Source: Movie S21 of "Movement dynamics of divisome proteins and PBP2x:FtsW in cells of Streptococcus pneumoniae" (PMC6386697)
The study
The authors film fluorescently tagged division proteins in live, ovoid Streptococcus pneumoniae (unencapsulated D39) to learn how the tubulin-like protein FtsZ and the septal peptidoglycan (cell wall) enzymes move, and how these movements relate to each other and to wall synthesis.

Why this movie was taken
It is part of the drug experiment. Cells were placed on an agarose pad with methicillin, a β-lactam used at a dose (0.3 µg/mL) that mainly inhibits the septal transpeptidase bPBP2x. For the companion bPBP2x movie, filming began after 45–75 min at 37 °C; the same timing is likely but not confirmed here. Cells express FtsZ-sfGFP (probably strain IU9985), shown in greyscale; brighter means more FtsZ, which forms rings at division sites. Single panel, TIRF microscopy (a thin layer near the coverslip), so cell outlines are not shown. Printed clock 0–174 s, about 1 s per frame. Scale bar length not stated (probably 1 µm).

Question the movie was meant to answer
How does FtsZ behave in cells treated with methicillin, and does it differ from untreated cells?

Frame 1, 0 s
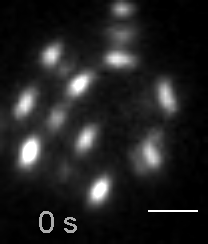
Even with methicillin probably already on board for 45 minutes or more, these pneumococci keep FtsZ assembled at discrete division sites. About ten compact bars stand out against a dark background, each probably the coverslip-facing arc of a ring seen edge-on, so each bar's long axis runs across its cell. The cell outlines are not visible.

FtsZ polymerises with GTP into short membrane-tethered filaments that treadmill, adding subunits at one end and losing them at the other. These filaments organise the divisome, in which FtsW polymerises septal glycan and bPBP2x crosslinks it. As a pneumococcus divides, FtsZ leaves the closing septum and builds new rings at the daughter equators. Methicillin blocks bPBP2x crosslinking, so the experiment asks whether FtsZ dynamics need active septal wall synthesis or run independently of it.

The sites differ in FtsZ content, and the difference follows a pattern. A faint band lies between two brighter ones in the uppermost row, and again between the upper-left ring and its diagonal partner and between the outer-left and central rings. In other work, pneumococci late in division show such a three-ring arrangement, a septum between two daughter equators (PMC8687745), so the faint bands are probably old septa losing FtsZ. One bar has a diffuse halo, perhaps FtsZ outside the ring or an overlapping cell. A single frame cannot show whether filaments are treadmilling.

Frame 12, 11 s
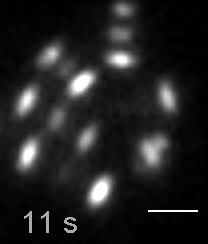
FtsZ is being redistributed within the division sites while the sites themselves stay put, as expected if short filaments are still turning over under methicillin. Neighbouring rings change in opposite directions: the brightest ring on the outer left loses signal and narrows over the 11 s, and the central one dims. The lowest ring of the uppermost row and the ring diagonally beside it brighten, so bleaching or a uniform focus shift cannot explain everything. In other work on pneumococcus, FtsZ treadmills at roughly 30 nm/s, fast enough to carry a filament across much of a ring's visible arc in this time, but no single filament can be tracked here.

The haloed site changes most. From about 6 s, FtsZ gathers in a side arm, and the bar becomes a forked patch while the halo on its other flank weakens. This suggests FtsZ filaments outside a single tight ring, possibly a tilted or nascent ring, although overlapping cells remain possible. Without untreated cells, these frames cannot show whether methicillin alters the speed.

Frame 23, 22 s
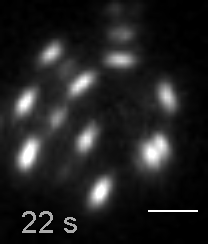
FtsZ occupancy keeps turning over within fixed sites under methicillin, and one site nearly empties. The outermost ring of the uppermost row fades steadily from about 13 s and is barely detectable by 20 s, leaving faint traces at its two edges. Its filaments probably treadmilled out of the thin imaged layer or depolymerised without replacement. The middle band of the row persists at a steady, weak level, which an old septum could also do over so short a time.

Other rings follow their own courses. The lowest ring of that row loses its bright centre and FtsZ spreads more evenly along the arc, while the large ring diagonally beside it stays intense until about 20 s, then dims and thins. The lower-left ring dips and recovers, so its loss is reversible, arguing against bleaching alone.

The forked site resolves into two adjoining lobes, both brighter by 22 s. This favours two neighbouring FtsZ assemblies, perhaps nascent rings or rings of overlapping cells, gaining filaments.

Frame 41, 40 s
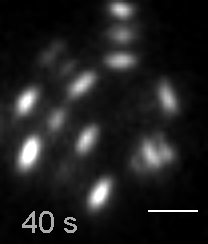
Under methicillin, a nearly empty division site regains FtsZ within about 10 s while another loses it, so low occupancy can be a passing state of a surviving ring. In the outermost ring of the uppermost row, two weak patches at the arc's edges are present at 25 s. One strengthens by 28 s, then signal extends across the arc and concentrates near its centre by 34 s. Filaments probably treadmilled in from the ring's sides, though local polymerisation could contribute.

The upper-left ring does the reverse, fading from about 28 s to faint fragments by 40 s. Such swings fit rings holding few filaments, whose gaps show as they pass the coverslip. Fuller rings average these gaps out: the lower-left ring gains FtsZ and stays intense.

The two-lobed site dims and breaks into several patches. Its bright side lobe, on the outer flank, falls to a small remnant, and a weak patch reappears on the opposite, inner flank, so its FtsZ looks less like two stable rings than a loose, shifting group of filaments.

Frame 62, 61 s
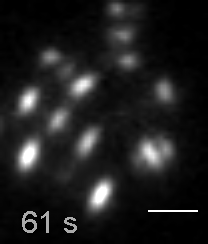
FtsZ keeps exchanging within fixed division sites under methicillin, and the outermost ring of the uppermost row now empties for a second time. Its FtsZ stays strong until about 50 s, then shifts toward one end of the arc, trailing a weak tail, and is reduced to two faint edge patches by 58 s, much as at 20 s. At 61 s one patch has strengthened, perhaps the start of another refilling. A dense filament group treadmilling toward the ring's side and leaving a filament-poor gap would explain this, although two episodes do not establish a regular period.

The lowest ring of that row loses much of its arc, keeping a patch toward one end, and the ring on the outer right shortens and fades. Meanwhile the upper-left ring, sparse since about 40 s, begins to regain FtsZ from about 50 s, so its loss is not permanent. The two brightest rings change least. Many overlapping filaments probably mask turnover there, though their centres are too bright for the display and could hide it as well.

At the two-lobed site, the main bar holds its place while the side lobe weakens and returns, favouring one persistent ring beside a variable assembly over the loose group suggested earlier.

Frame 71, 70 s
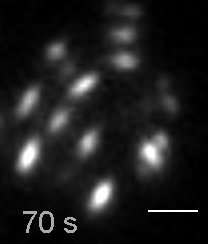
Another division site, the ring on the outer right, nearly empties under methicillin, and quickly. Its FtsZ stretches along the arc until about 64 s, thins from the middle, and by 67 s leaves only two faint patches toward the ends, the stronger still present at 70 s. A gap between filaments moving in opposite directions would explain this, as would local disassembly. Meanwhile the lowest ring of the uppermost row refills, its FtsZ spreading back across the arc from about 66 s, so the whole field is not simply losing signal.

The outermost ring of that row stays sparse: the patch seen at 61 s fades and weak signal reappears toward the other end, so the refilling I suggested then has not followed. The upper ring of the outer-left pair loses its bright centre after 67 s, while the lower one and the bottom ring barely change.

At the two-lobed site, the main bar persists and brightens as the side lobe shifts toward one of its ends, again fitting a stable ring beside a mobile assembly.

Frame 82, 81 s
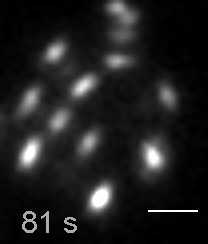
FtsZ refills a nearly empty division site again under methicillin, this time the ring on the outer right. Its two end patches join into a weak continuous arc by about 74 s, the signal wavers, and by 81 s it is stronger and centred. Filaments entering the gap from both sides would explain this, though new polymerisation could add to it. The upper-left ring also dips until about 74 s and then recovers. In the uppermost row, the middle ring fades while the lowest condenses and peaks near 77 s, then dims.

The outermost site in that row gains FtsZ as two patches offset along the cell's length, rather than lying on one line. This suggests a tilted ring or two closely spaced assemblies, so treating it as one simple arc may have been too simple.

At the two-lobed site, the side lobe fades after 72 s and is essentially gone by 77 s. The main bar dips, then recovers, strengthening the case for a persistent ring beside a transient assembly.

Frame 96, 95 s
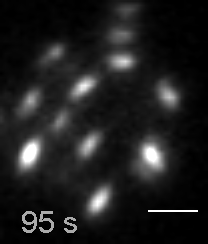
FtsZ at the outermost site of the uppermost row gathers and then disperses under methicillin. The two offset patches join into a bent arc by 83 s, condense into one bright spot at 86 s, then spread toward one end as a weakening band that is nearly gone by 95 s. One filament group treadmilling across to meet another, before both move on or disassemble, would explain this; it weakens the idea of two fixed, closely spaced assemblies. The previous sparse phase lasted from about 57 to 76 s, whereas the first was over within about 15 s, so these losses keep no regular period.

The bottom ring shows that even FtsZ-rich rings turn over: its compact, intense cluster dims by 86 s and becomes a narrower, longer bar, qualifying my earlier view that such rings change little. The upper-left ring fades after 90 s, while the lowest ring of the uppermost row fills.

At the two-lobed site, the outer side lobe does not come back. From about 86 s weak FtsZ gathers instead on the opposite, inner flank, toward the middle of the group, and strengthens by 95 s as the main bar brightens. FtsZ can therefore assemble on either side of a lasting ring at different times, as two separate nascent rings would allow, though overlapping cells remain possible.

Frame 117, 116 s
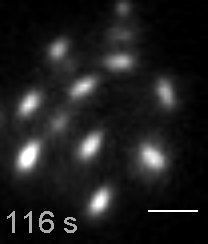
FtsZ at the upper-left ring goes through another near-complete loss and the start of a refill under methicillin. It fades to faint fragments by 106–109 s, then a compact patch appears at 112 s toward one end of the old arc and strengthens markedly by 116 s. One filament group entering the imaged arc, or polymerising there, explains this better than a gap closing evenly from both sides. This ring's lows, near 44, 73 and 107 s, could reflect filament groups passing repeatedly, but the first lasted some 20 s, the second was shallow and three events are few.

The central ring weakens until about 106 s and then refills, while the bottom ring condenses again into an intense cluster by 106–112 s. The outermost site of the uppermost row holds only a small patch, which drifts slowly along the arc, so it has not refilled.

At the two-lobed site, the inner-flank assembly persists until about 112 s, then is lost as the main bar dims and tilts by 116 s; the outer flank stays nearly empty. The paired loss weakens the idea that the main bar is independent of its variable neighbour.

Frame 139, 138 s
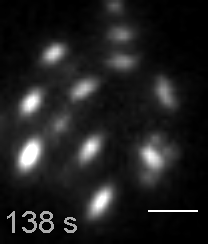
FtsZ at the upper-left ring now completes its refill under methicillin. The compact patch spreads from its end of the arc to fill it by 123 s, stays strong to about 131 s, then shortens with its weight slightly toward the opposite end. That fits a filament group treadmilling across the imaged arc, although local polymerisation could add to it. The outermost site of the uppermost row nearly empties again at about 130–136 s, and by 138 s a patch returns toward one end of the arc. The upper ring of the outer-left pair condenses by 123 s, stretches and dims to 134 s, then brightens compactly; the bottom ring falls to its lowest level so far near 127 s and recovers, so a full ring can also lose much of its FtsZ.

At the two-lobed site, the main bar dims at 120 s but persists, and by 138 s weak patches lie on both its flanks, the two places where FtsZ gathered separately before. This restores the case for a lasting ring. In other work on pneumococcus, rings of MapZ guide treadmilling FtsZ filaments outward from the septum to the daughter equators (PMC8687745), so these patches may be early nascent rings, though overlapping cells remain possible.

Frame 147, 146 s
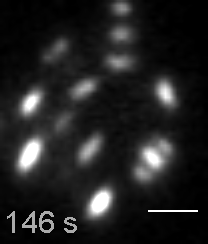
FtsZ at the two-lobed site consolidates into an assembly on each side of the main bar under methicillin. Diffuse signal on one flank gathers into a distinct patch by 141 s, the opposite patch sharpens by about 145 s, and the main bar between them brightens. This near-symmetrical layout along the cell's length strengthens the case for a mature septal ring with two nascent rings, although 8 s is short and overlapping cells are not excluded.

The upper-left ring empties steadily after 139 s, leaving two faint patches by 146 s, and is nearing its fourth low. At the published ~30 nm/s, a filament would probably need over a minute to circle a full-sized ring, so several groups passing in turn explain these losses better than one recirculating group.

Elsewhere the central ring weakens while the outer-right ring fills after 142 s, the bottom ring condenses, and the outermost site of the uppermost row refills as its patch moves from one end toward the middle of the arc, so turnover remains unsynchronised between sites.

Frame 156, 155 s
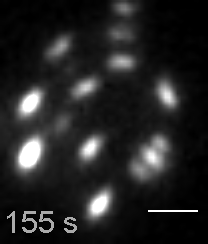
FtsZ at the upper-left ring goes through another loss and one-sided refill under methicillin. The last fragments fade to a low at about 148–149 s, then a compact patch forms toward one end of the arc by 150 s, brightens, and extends along it by 154–155 s. This repeats the refill that began at 112 s, from the same end. A filament group entering the imaged arc from one side explains this sequence best, though polymerisation starting there would look similar. The intervals between this ring's lows, roughly 29, 34 and 42 s, support only loose recurrence.

FtsZ in the central ring condenses from a weak, elongated band into a bright compact cluster from about 149 s. Meanwhile, the middle ring of the uppermost row becomes diffuse, and the bottom ring narrows after 150 s.

At the two-lobed site, both flanking assemblies persist as the main bar dims. One flank spreads into a band roughly parallel to the main bar, as a nascent ring would, but overlapping cells remain possible.

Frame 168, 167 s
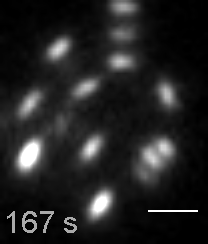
FtsZ at the upper ring of the outer-left pair disperses under methicillin. Its intense cluster holds until about 161 s, then stretches and thins into a weaker band along the arc by 167 s. The ring keeps its place and stays occupied, so a dense filament group probably spread or moved out of the imaged layer, or partly depolymerised. The ring below it stays intense, so bleaching is a poor explanation.

The upper-left ring does the opposite, filling by about 159 s and holding, which completes its one-sided refill. FtsZ at the outermost site of the uppermost row gathers into a compact patch toward one end by 159 s, then extends across the arc from 163 s.

At the two-lobed site, the outer flank blurs into a weak band by 157–159 s, then gathers into a patch nearly as bright as the main bar by 167 s, while the opposite flank fades. Sparse nascent rings turning over separately could explain this, though a slight cell tilt or overlapping cells remain possible.

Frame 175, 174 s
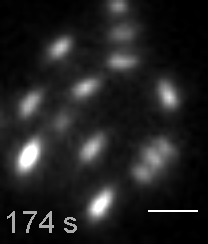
FtsZ reverses its balance across the two-lobed site under methicillin. The inner flank, which had faded, gathers into a distinct patch by 172–174 s, while the outer flank and main bar dim. Opposite shifts on either side of a persistent bar fit two sparse nascent rings turning over independently beside a mature septal ring; a slight cell tilt or overlapping cells are still possible.

At the outermost site of the uppermost row, the arc retracts from about 170 s to one compact patch toward one end by 173 s, so its latest filling was again brief. The lowest ring of that row flattens into a weaker, more even band, whereas the outer-right ring gains FtsZ.

FtsZ therefore keeps exchanging at lasting sites to the end, consistent with treadmilling that does not need normal bPBP2x crosslinking. In other work with this drug at a dose that mainly inhibits PBP2x, PBP2x motion virtually halts while FtsZ motion is unaffected (PMC12214887), but this movie alone cannot show that FtsZ speed is unchanged.

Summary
In dividing pneumococci, GTP-driven FtsZ filaments treadmill around the division site and organise the wall-building divisome, then move to new rings at the daughter equators. Under methicillin, which mainly blocks crosslinking by bPBP2x, FtsZ stays assembled at about ten main sites for 174 s, while its distribution within them keeps changing. The upper-left ring empties and refills repeatedly, with lows near 44, 73 (shallower), 107 and 149 s. The outermost site of the uppermost row is nearly empty around 20 s, sparse from about 57 to 76 s and for most of 95–137 s, and the outer-right ring nearly empties by 68 s. FtsZ-rich rings vary less, probably because overlapping filaments mask turnover, although their centres exceed the display range; even so, the bottom ring weakens clearly near 127 s. At the two-lobed site a lasting main bar gains weak FtsZ first on its outer flank (about 8–37 and 60–73 s), then on its inner flank (about 90–114 s), and on both from about 140 s, probably nascent rings beside a mature septum. Changes are unsynchronised and total signal does not decline, so bleaching or focus alone cannot explain them.

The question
FtsZ in methicillin-treated cells keeps its rings and keeps exchanging within them, and some of the movement is directional. The upper-left ring refills from the same end of its arc at 112 and 150 s, and at the outermost site of the uppermost row a patch crosses the arc one way at 138–160 s and back at 160–172 s, as differently oriented filaments would. Such patches move at roughly 7–22 nm/s, assuming a 1 µm scale bar; the curved, thinly imaged arc makes this an underestimate. The study's untreated FtsZ-sfGFP movie (S1) shows the same emptying and refilling of sparse rings, the same septum-plus-flanks triplets, and patches at 12–31 nm/s measured the same way. A few hand-picked passes cannot test for a small difference, but the study's supplement reports no significant change in FtsZ velocity with methicillin and no circumferential bPBP2x movement in the companion movie (S22). Later work agrees that PBP2x virtually halts while FtsZ motion is unaffected (PMC12214887). FtsZ treadmilling therefore does not depend on bPBP2x crosslinking; this field itself carries no readout of bPBP2x inhibition.

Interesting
1. Several sites form a bright–faint–bright series across parallel bars, clearest in the uppermost row. The faint site between the outer-left and central rings gains FtsZ until about 80 s, then loses a good part of it by 174 s; the middle site of the uppermost row stays level. Old septa may still be handing FtsZ to daughter rings under the drug. Moderately sure of the old septa, less of the transfer; outlines, a septal wall label and longer filming would test it.

2. The outer rings of all four such series move apart steadily, by about 6–13% along the cell axis in 150 s (roughly 0.1 µm), while distances between several neighbouring chains hardly change. The cells are therefore probably still lengthening, by peripheral wall synthesis that bPBP2x inhibition should largely spare. Two untreated series in S1 lengthen by about 14–15%, so this is not a drug effect. Moderate confidence; chain bending or pad movement could contribute, and tracked outlines and PBP2b-depleted cells would test it.

3. The two flanks at the two-lobed site fill at different times and are almost uncorrelated over the movie. Sister nascent rings may gain filaments separately. Moderate confidence, because tilt or overlapping cells remain possible; three-dimensional imaging or vertically held cells would distinguish these.

